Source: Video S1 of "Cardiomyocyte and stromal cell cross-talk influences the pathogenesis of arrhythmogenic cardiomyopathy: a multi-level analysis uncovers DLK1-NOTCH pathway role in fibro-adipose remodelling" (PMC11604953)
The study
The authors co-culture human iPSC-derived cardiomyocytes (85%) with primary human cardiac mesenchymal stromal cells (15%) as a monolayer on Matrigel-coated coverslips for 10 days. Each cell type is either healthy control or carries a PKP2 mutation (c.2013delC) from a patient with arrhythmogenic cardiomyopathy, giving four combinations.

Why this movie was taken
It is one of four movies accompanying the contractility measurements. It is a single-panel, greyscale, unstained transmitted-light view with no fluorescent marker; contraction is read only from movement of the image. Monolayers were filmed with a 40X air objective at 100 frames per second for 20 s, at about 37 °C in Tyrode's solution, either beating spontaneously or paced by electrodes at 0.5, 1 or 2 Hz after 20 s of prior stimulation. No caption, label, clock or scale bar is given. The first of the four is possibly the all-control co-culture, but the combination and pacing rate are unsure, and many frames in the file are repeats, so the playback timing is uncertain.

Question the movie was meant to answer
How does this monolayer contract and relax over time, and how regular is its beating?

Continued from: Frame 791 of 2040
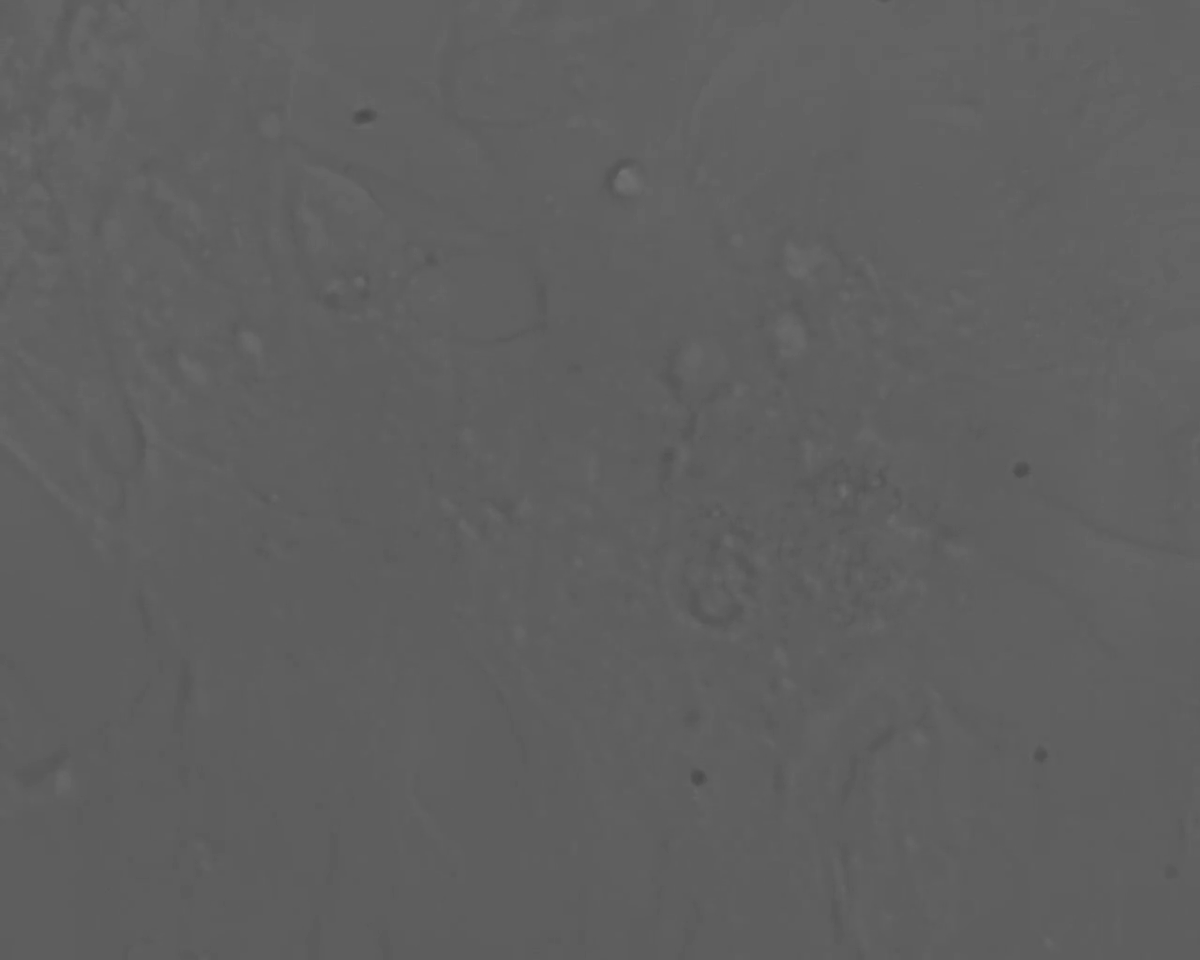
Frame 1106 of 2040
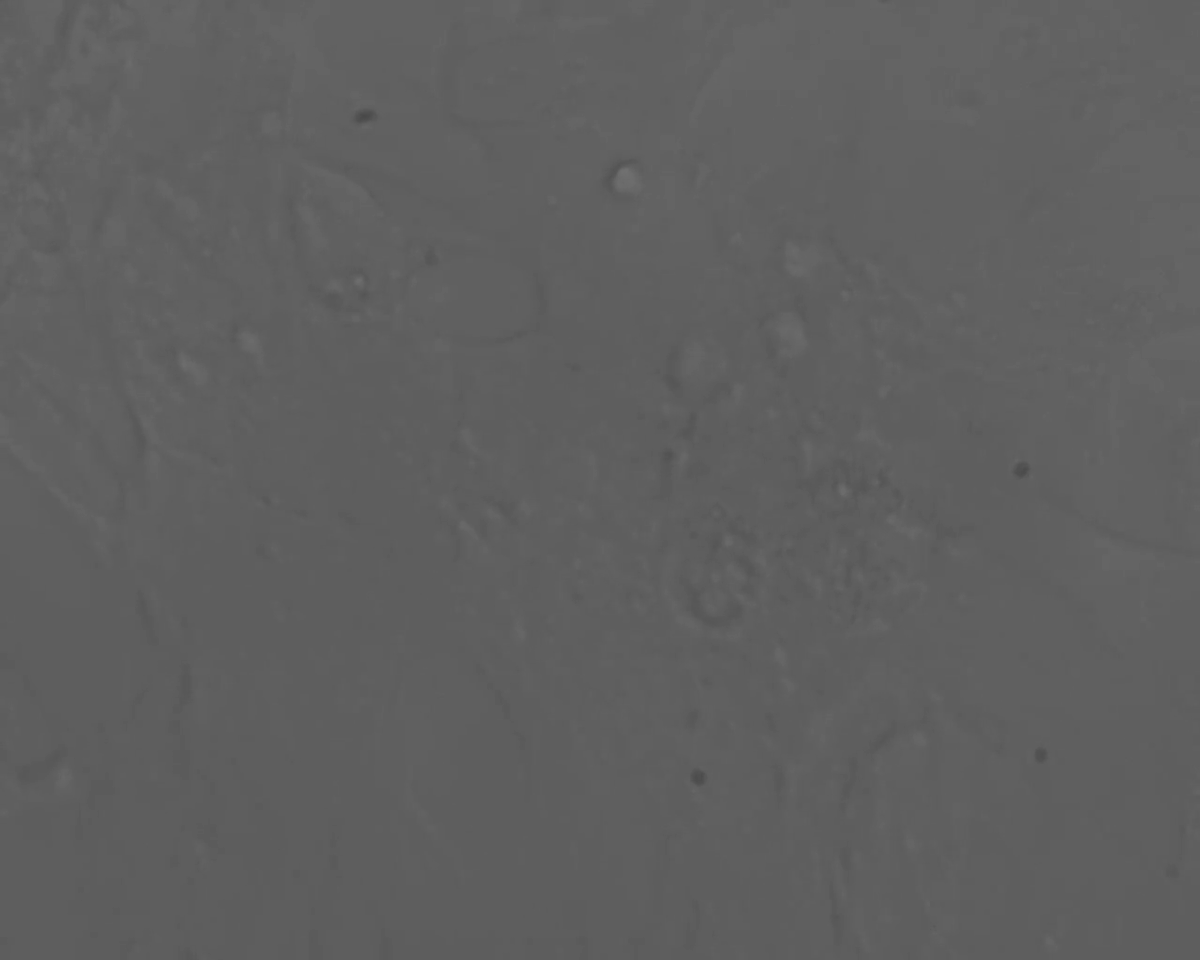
The sheet keeps its rhythm and twitch through three more beats, with no sign of fatigue or residual tension midway through the file. The rounded bodies rest through frame 1019, are well into shortening by 1031, stay near their peak at 1043 to 1056, recoil through 1069 and are nearly home by 1081. Their resting positions match frame 791, and their excursion resembles earlier beats, so each calcium release is probably still matched by its removal. The link below the largest body bends and straightens again without a lasting gap.

This onset falls about 300 frames after the last one compared and about 995 after the first beat, which is ten periods just under 100 frames. The beats in between keep the same spacing, so timing remains steady.

The twitch occupies about 60 to 70 frames, leaving roughly a third of the cycle for diastole. At 2 Hz, a beat this long would be cut into by the next, so relaxation would have to quicken or remain incomplete. That is an inference from this rhythm, not something tested here.

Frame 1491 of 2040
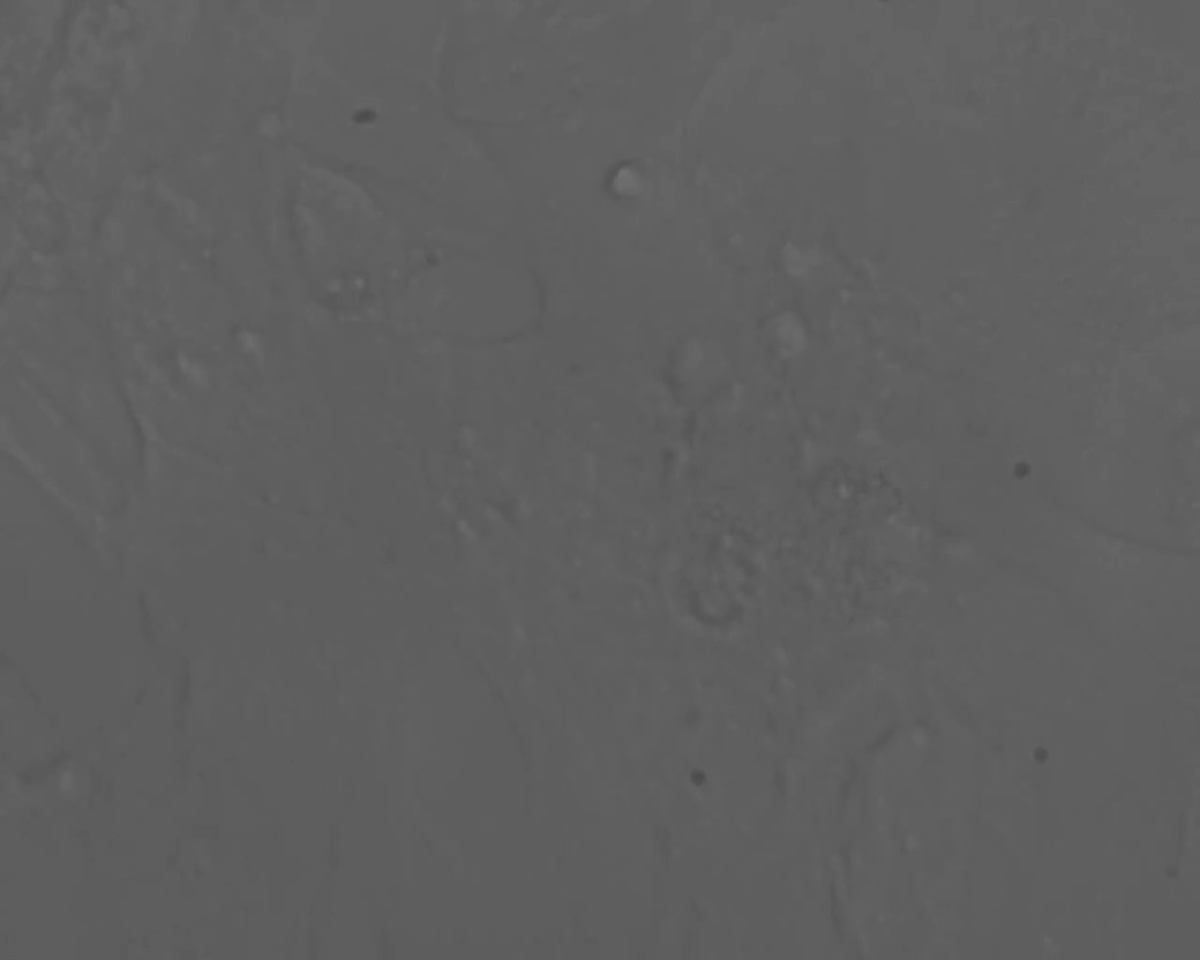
The sheet is still following the same rhythm and twitch at its fifteenth beat, with no visible fatigue or loss of attachment. The rounded bodies rest through frame 1416, are shortening by 1429, stay near their peak at 1441 to 1453, and are almost home by 1479. By 1491 they are back at the resting positions of frame 1106, and the link below the largest body has straightened again. Shortening remains quicker than recoil, so calcium release and removal are probably staying balanced.

This onset comes ten beats after the one at frames 416 to 429, giving a mean period of about 99.5 frames, and the four beats in this interval are 99 to 100 frames apart. In other work, spontaneously beating human iPSC-derived clusters varied from beat to beat by about 3% of the interval on average (PMC6773847), far more than here. The near-exact match to 1 Hz therefore favours pacing, if the recording rate holds. The file's length, close to 20 s at 100 frames per second, supports that rate.

If the sheet is paced, such regularity shows that it follows its stimulus, not that its intrinsic rhythm is stable, and it does not reveal PKP2 genotype.

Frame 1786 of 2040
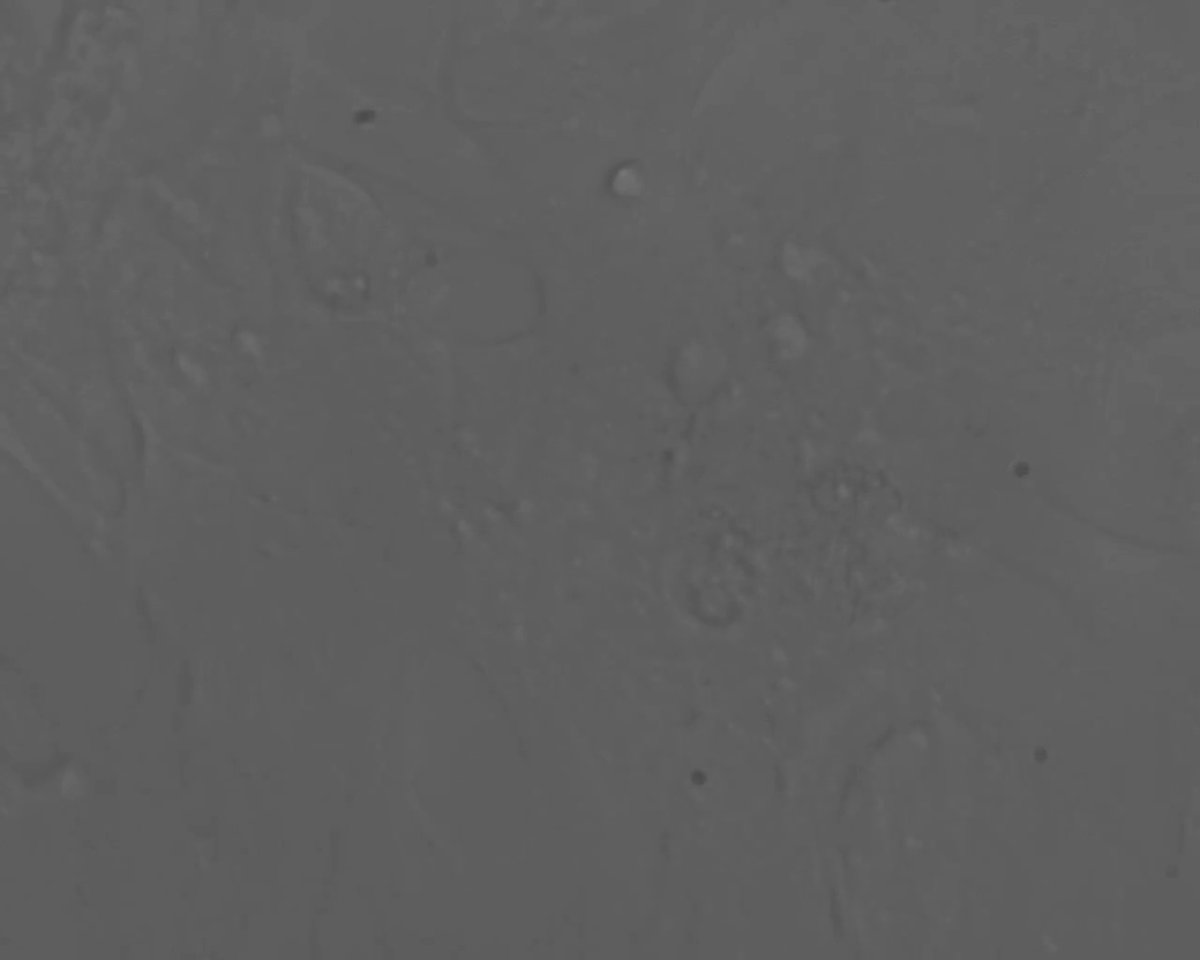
The sheet keeps the same steady, full-recovery beating, with no visible run-down late in the file. In the latest cycle the rounded bodies rest through frame 1711, have begun shortening by 1721, are nearly at peak by 1736, hold at 1749, are partway back at 1761 and almost home by 1773. They then match their frame 1491 positions, and the link has bent and straightened again, so neither residual tension nor loss of attachment is evident.

Most shortening falls within about 16 frames, consistent with near-synchronous calcium release in the moving myocytes, while recoil takes about half as long again. Thirteen beats separate this onset from the one near frame 420, so the mean period stays at about 99.5 frames.

Odd- and even-numbered beats up to this point have almost the same excursion, varying by only about 3%. This argues against strong-weak alternation, a sign of unstable calcium cycling, and no isolated irregular beat interrupts the series.

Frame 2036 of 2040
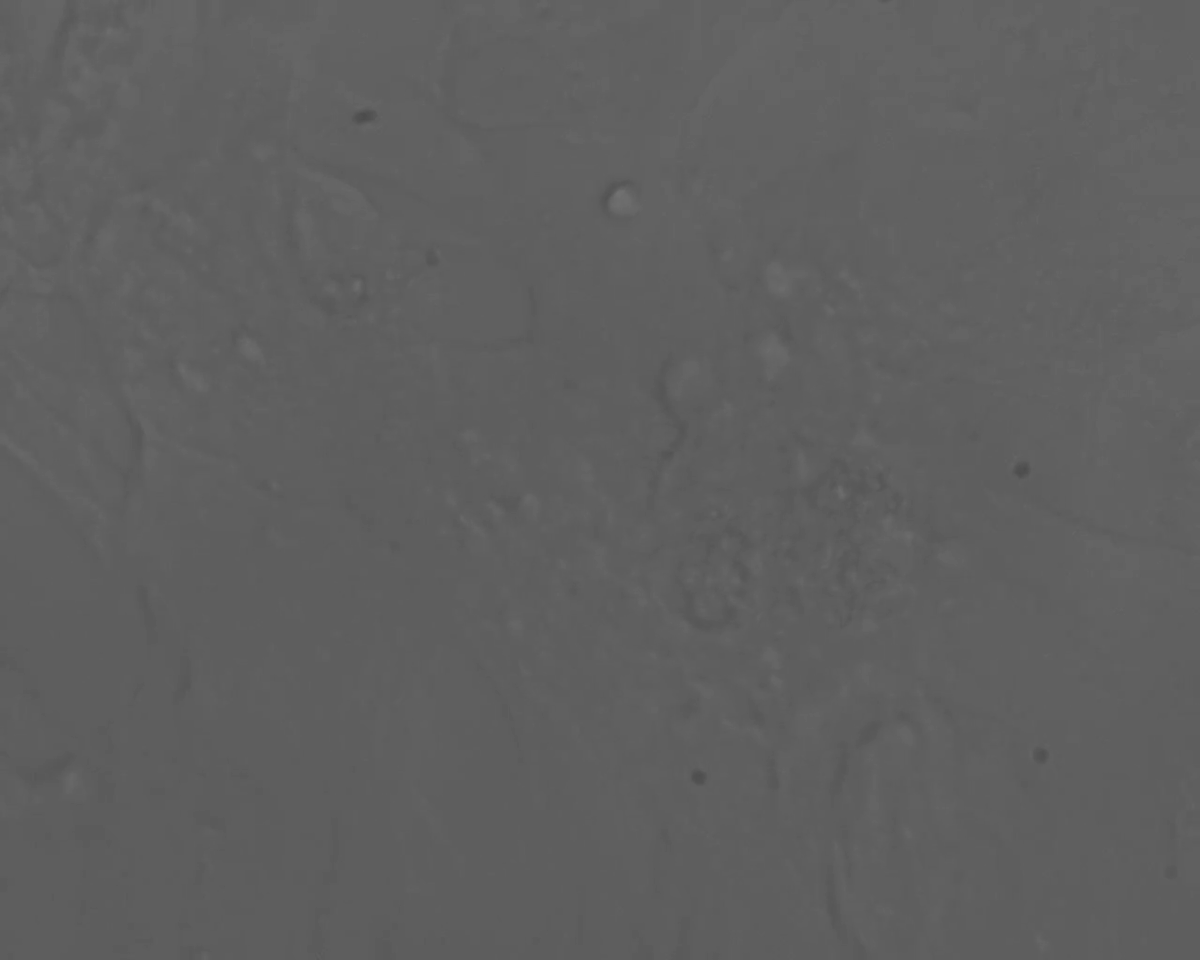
The sheet ends the record contracted, in its twenty-first beat, with none skipped. The changed spacing since frame 1786 therefore reflects beat phase, not residual tension. The previous beat was still near its peak at frames 1936 to 1949, partway back by 1961 and almost home by 1973. The rounded bodies then rested until about 2011, were shortening by 2023 and are near peak at 2036, with the link below the largest body sharply kinked again.

This gives a direct comparison of consecutive beats: the bodies reach nearly the same position at 1936 and 2036. That strengthens the case against strong-weak alternation and suggests similar calcium release each time. Sixteen beats separate this onset from the one near 420, so the mean period is about 99.5 frames.

Overall, the sheet shortens quickly, relaxes more slowly but fully, and beats regularly near 1 Hz if the recording rate holds. Single intervals differ from the mean by less than a frame. Pacing is therefore the best explanation, though the stimulus is not visible, and this movement alone cannot identify PKP2 genotype.

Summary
The sheet contracts as a coordinated but mechanically uneven unit. In cardiomyocytes generally, excitation spreads through gap junctions, calcium release lets myosin pull on actin, and SERCA and the sodium-calcium exchanger then restore low calcium. Here the sheet first rests, then shortens from about frame 27 to a peak near 51. The rounded bodies move toward the granular perinuclear patch while cells on its other side move the opposite way, so this is shortening and not drift. The cells are largely re-lengthened by 76 and settle by about 90 to 100, without a long plateau.

Tracking every beat gives twenty complete twitches, then the start of a twenty-first before the end. They come every 99.5 frames on average, about 1 s if 100 frames per second holds, with the spacing varying by about half a frame. Excursion varies by only about 3%, with full return each time. Calcium release and removal are therefore probably balanced. No gaps open, so attachments appear to hold, although calcium, voltage and junctions are not seen directly.

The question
The monolayer shortens over roughly 20 to 25 frames and relaxes more slowly, over about 40 including the tail, then rests before the next beat. No beat is skipped, extra or strongly alternating.

The movie answers clearly for the pattern and regularity of beating at this site, and only partly for absolute speed, because the playback rate is uncertain. Pacing at 1 Hz is very likely: two sister movies (S2 and S3) show nearly the same mean period, 99.4 and 99.6 frames, and spontaneous human iPSC-derived clusters elsewhere varied by about 3% of the interval (PMC6773847) against about 0.5% here. Steady beating is not automatic in this assay, because in sister movie S4 a second, smaller contraction comes to follow most beats before the next one. Regularity here mainly shows that the sheet follows its stimulus. Neither force nor PKP2 genotype can be read.

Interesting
1. Contraction converges on a band of cells running through the granular patch. Cells on both sides move strongly toward it, the patch itself moves about a third as far as the rounded bodies, and the region beyond those bodies is stretched because its far border hardly moves. Stiffer or stromal cells may be carried or stretched passively by stronger myocytes. The pattern is clear; its cause is a guess. Displacement mapping followed by troponin and vimentin staining of the same field would test it.

2. The thin link below the largest body kinks at peak and straightens on recoil, and its upper part shortens to roughly half. It may be a slack process or border being compressed, rather than a load-bearing connection. I am confident of the bending, not its identity. Membrane labelling, N-cadherin and plakophilin-2 staining, or laser cutting would help.

3. Relaxation is not simultaneous. An oval cell some distance from the patch, beside a loop-shaped border, moves back about 7 frames before the rounded bodies in the average beat, and earlier than them in all twenty beats. Its own calcium transient or action potential may be shorter, or stronger neighbours may pull it back while still contracting. The lead is measured; its cause is a guess. Calcium or voltage imaging of the same cells would separate the two.

